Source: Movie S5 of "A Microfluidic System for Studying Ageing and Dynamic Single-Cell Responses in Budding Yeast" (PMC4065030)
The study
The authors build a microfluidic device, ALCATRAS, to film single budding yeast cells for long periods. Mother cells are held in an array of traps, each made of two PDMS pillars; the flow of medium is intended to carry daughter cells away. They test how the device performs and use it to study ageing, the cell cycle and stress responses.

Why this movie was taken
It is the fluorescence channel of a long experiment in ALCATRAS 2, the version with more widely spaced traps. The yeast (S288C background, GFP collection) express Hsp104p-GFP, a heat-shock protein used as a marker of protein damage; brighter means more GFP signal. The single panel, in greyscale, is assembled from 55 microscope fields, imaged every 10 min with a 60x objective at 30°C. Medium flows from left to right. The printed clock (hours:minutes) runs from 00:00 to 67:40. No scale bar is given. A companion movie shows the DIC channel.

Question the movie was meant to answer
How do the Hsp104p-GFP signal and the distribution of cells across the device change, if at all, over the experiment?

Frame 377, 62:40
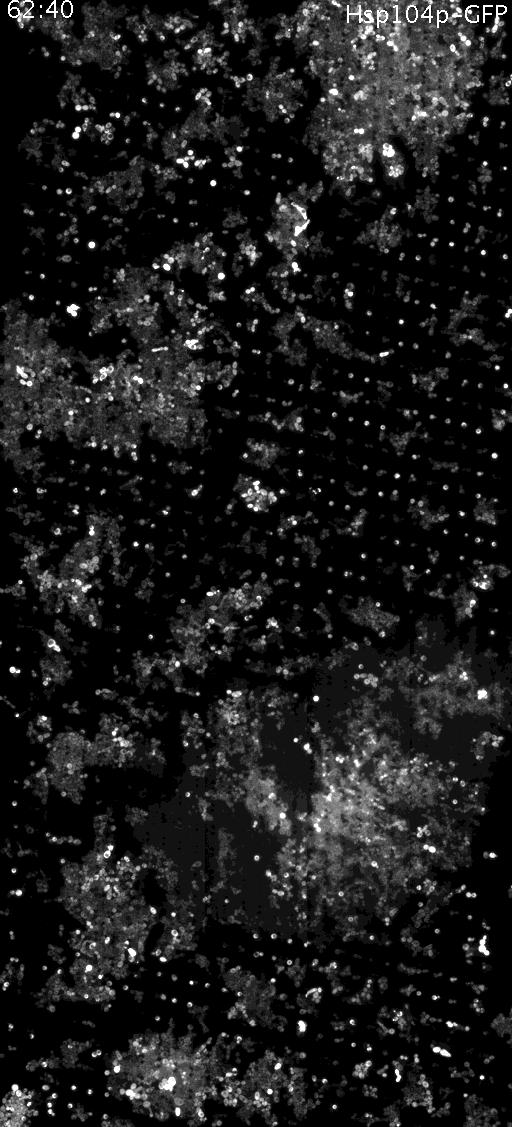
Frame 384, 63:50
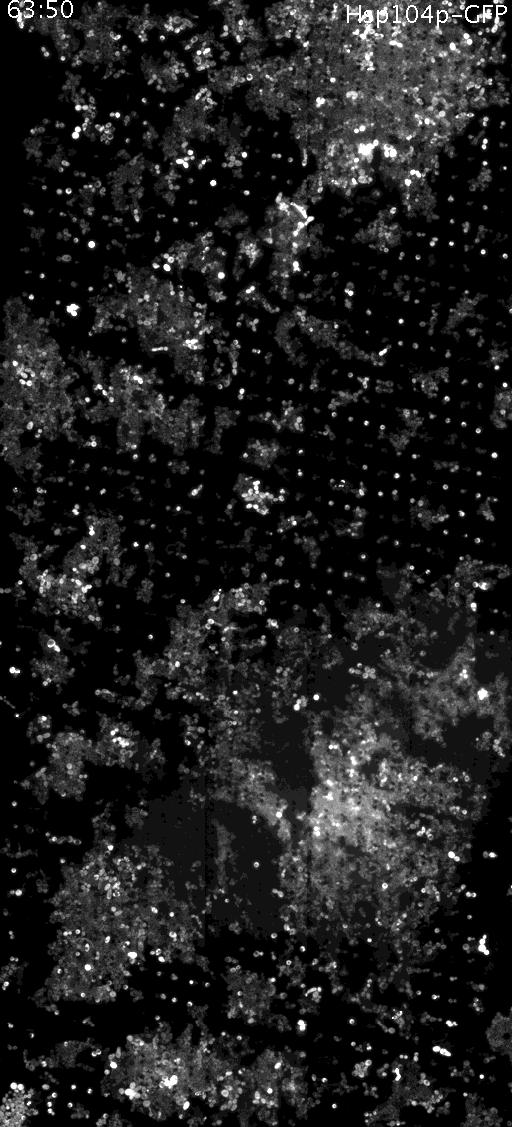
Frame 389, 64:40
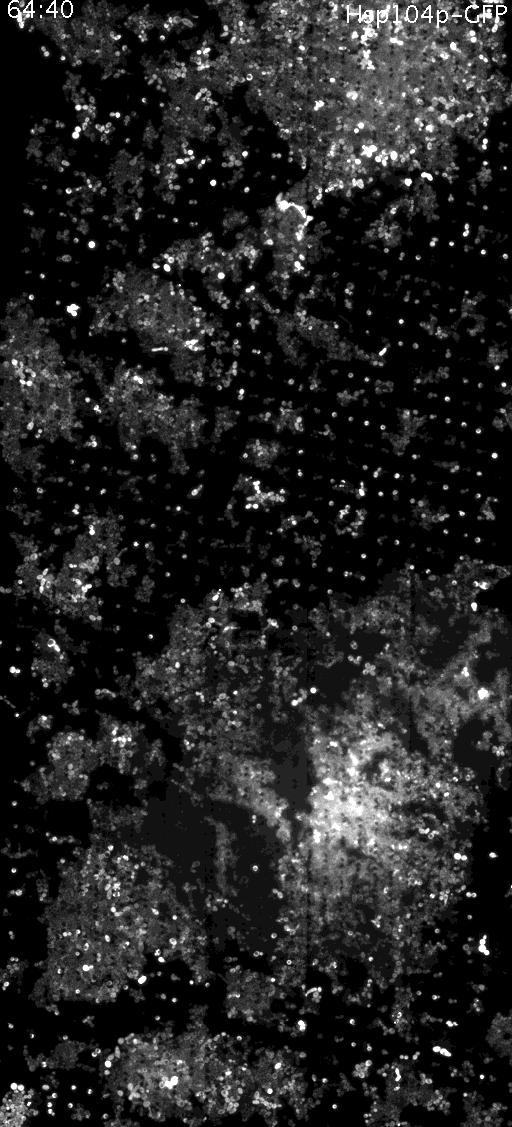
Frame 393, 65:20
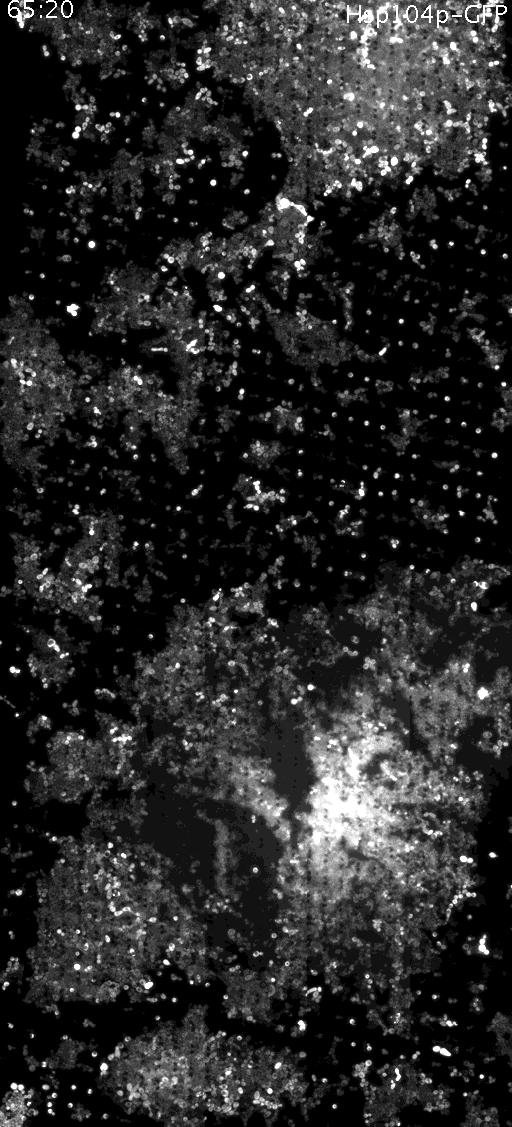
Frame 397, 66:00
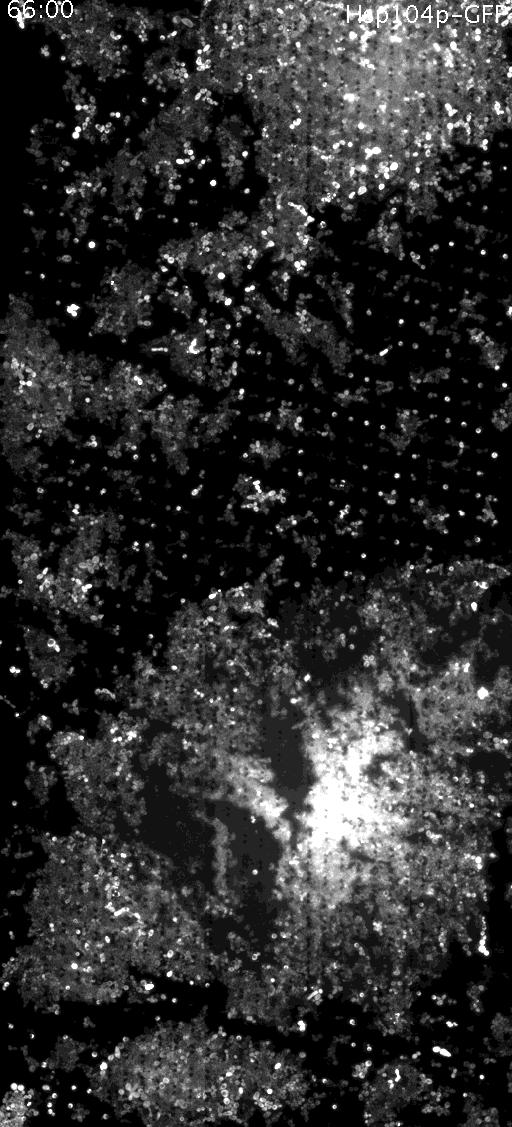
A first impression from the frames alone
Hsp104p-GFP surges in place in a crowded core within hours, while isolated bright mothers stay steady. Frames: from about 62:00 the core brightens stepwise, saturates the display by 65:20, and the saturated zone is still widening at 67:40. The main gaps keep nearly the same outline, so division or migration alone does not explain it. Isolated mothers do not brighten, which argues against display scaling. Knowledge: starvation and stress can raise Hsp104p in yeast. Inference: this could be a collective stress response behind obstructed flow, or a switch from one cell layer to several. Either would make population Hsp104p brightness a poor ageing readout late in the run.

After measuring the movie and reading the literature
Clog brightening may be stacked cells, not Hsp104
Late in a 67-hour yeast experiment two crowded patches surge in a stress-protein signal; in one the extra light is mostly a smooth haze that fits yeast piling into extra layers, and in the other the evidence is mixed, so the movie does not show that each cell makes more protein.

Yeast that escape removal in this chip eventually jam between the traps. In the last hours two jammed masses become very bright in the Hsp104p-GFP channel. The lower core climbs from a mean of 60 at frame 373 to 207 at the end, about half its pixels clipped, and the upper mass follows. The 155 isolated spots measured stay level or fall, median ratio 0.90, so this is not a display change. The rise is gradual and begins before 62:00.

Does each cell make more Hsp104? No z-stack, constitutive reporter or ceiling measurement exists, so cause is inferred. DIC shows the core is packed before most of the rise, and the lasting 'gaps' are packed too, with cells almost dark in GFP, of unknown identity.

If cells brighten, bright and dim parts should move apart in proportion. If unfocused layers are added, a smooth haze should lie over everything, pillars included. In the upper mass haze fits: 22 of 23 tiles and 51 of 65 pillars are nearer additive than proportional, and adding a constant to an earlier frame reproduces the later one while gain, with or without blur, does not.

The lower core is mixed. Pillars lean to haze (18 of 27, plus 3 of 3 in the brightest group), but only 15 of 23 and 18 of 30 tiles do, and 14 of 28 earlier on. Its edge gains real cell-scale contrast, and GFP-dark pillars do not discriminate (9 of 19). Incoming GFP cells could cause this, and so could more GFP per cell.

A 6 micron chamber has little room for extra layers, so stacking implies that the ceiling lifts. In the lower mass DIC supports a local optical change: cell texture fades and bright dots appear at pillar sites, on GFP-bright and GFP-dark sides. The upper mass lacks that dot change, and DIC texture predicts brightness only weakly. The lift is untested.

The source paper reports clogging from 50 h but not this brightening. Its Hsp104 plot follows original mothers and ends at 50 h, so its ageing result is untouched. Yeast under confinement are known to raise PDMS chamber height and constitutive GFP, which makes this a likely imaging artefact of a known kind rather than new biology.

The first reader's observation holds. Of its two explanations, multilayering is favoured in the upper mass and only modestly in the lower core; a collective stress response is neither shown nor excluded. Its practical warning stands: pooled brightness in these clogs is not a readout of Hsp104 per cell.

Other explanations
A. More Hsp104p-GFP per cell (starvation or pressure): about 25-30% as a major part in the lower core, about 15% in the upper mass. For: the proportional share (f about 0.4) in lower-core tiles, a central location, known stress inducibility of Hsp104 (background). Against: most pillars and upper tiles nearer additive. Mixing of bright and dark cells as GFP cells move in could also raise lower-core texture, so f 0.4 is not proof.
B. Packing or invasion by GFP-positive cells: contributes in the lower mass, about 15% as main cause; seen at originally dark pillars, but the core was already packed in DIC.
C. Display gain, exposure or stitching: under 3% (155 spots).
D. Defocus of brighter cells: about 5%; autocorrelation does not broaden enough in the two windows tested.
E. Rising autofluorescence or fluorescence released from lysed cells: about 5%, no test available.

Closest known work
Nearest: PMC11809470 (opened). Yeast growing under confinement deform a PDMS chamber, its height rises linearly with growth-induced pressure, and constitutive GFP per cell rises too. Same: jammed growth, PDMS lift, brighter non-stress reporter. Differs: closed calibrated chamber, confocal and phase imaging, no Hsp104. Left as new: only that a similar effect may distort Hsp104 brightness in clogs of an ageing chip.
PMC6624017 (opened): glucose gradients and expression landscapes in yeast monolayers, the basis of rival A; hexose transporters, fixed 4.5 micron chambers.
PMC11657196 (opened): clogging in lifespan chips, traps and flow; no fluorescence issue in passages read.
Not opened, listed in a check: PMC5425278, PMC4635334. PMC5022770 unavailable.

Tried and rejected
My first draft called almost all the extra light additive; the tile count does not support that for the lower core, so the claim is narrowed.
GFP-dark cells as a layer-number control: surroundings of initially dark pillars rise 18 to 64, but haze and GFP-cell invasion confound it.
DIC texture loss as a thickness gauge: weak.
Frame-to-frame DIC correlation: core rises to 0.72, fits jamming, noisy.
Pillars chosen on late frames gave a rising difference in the upper group (22 to 65) and left group (9 to 35), against my reading. Chosen on earlier frames, upper is nearly flat and left is inconsistent: 9 of 25, then 21 of 30, then 26 of 38 nearer additive. Bottom: too few and noisy (8 of 12).
Dark-layer brightness against distance: uninformative because of quantisation.

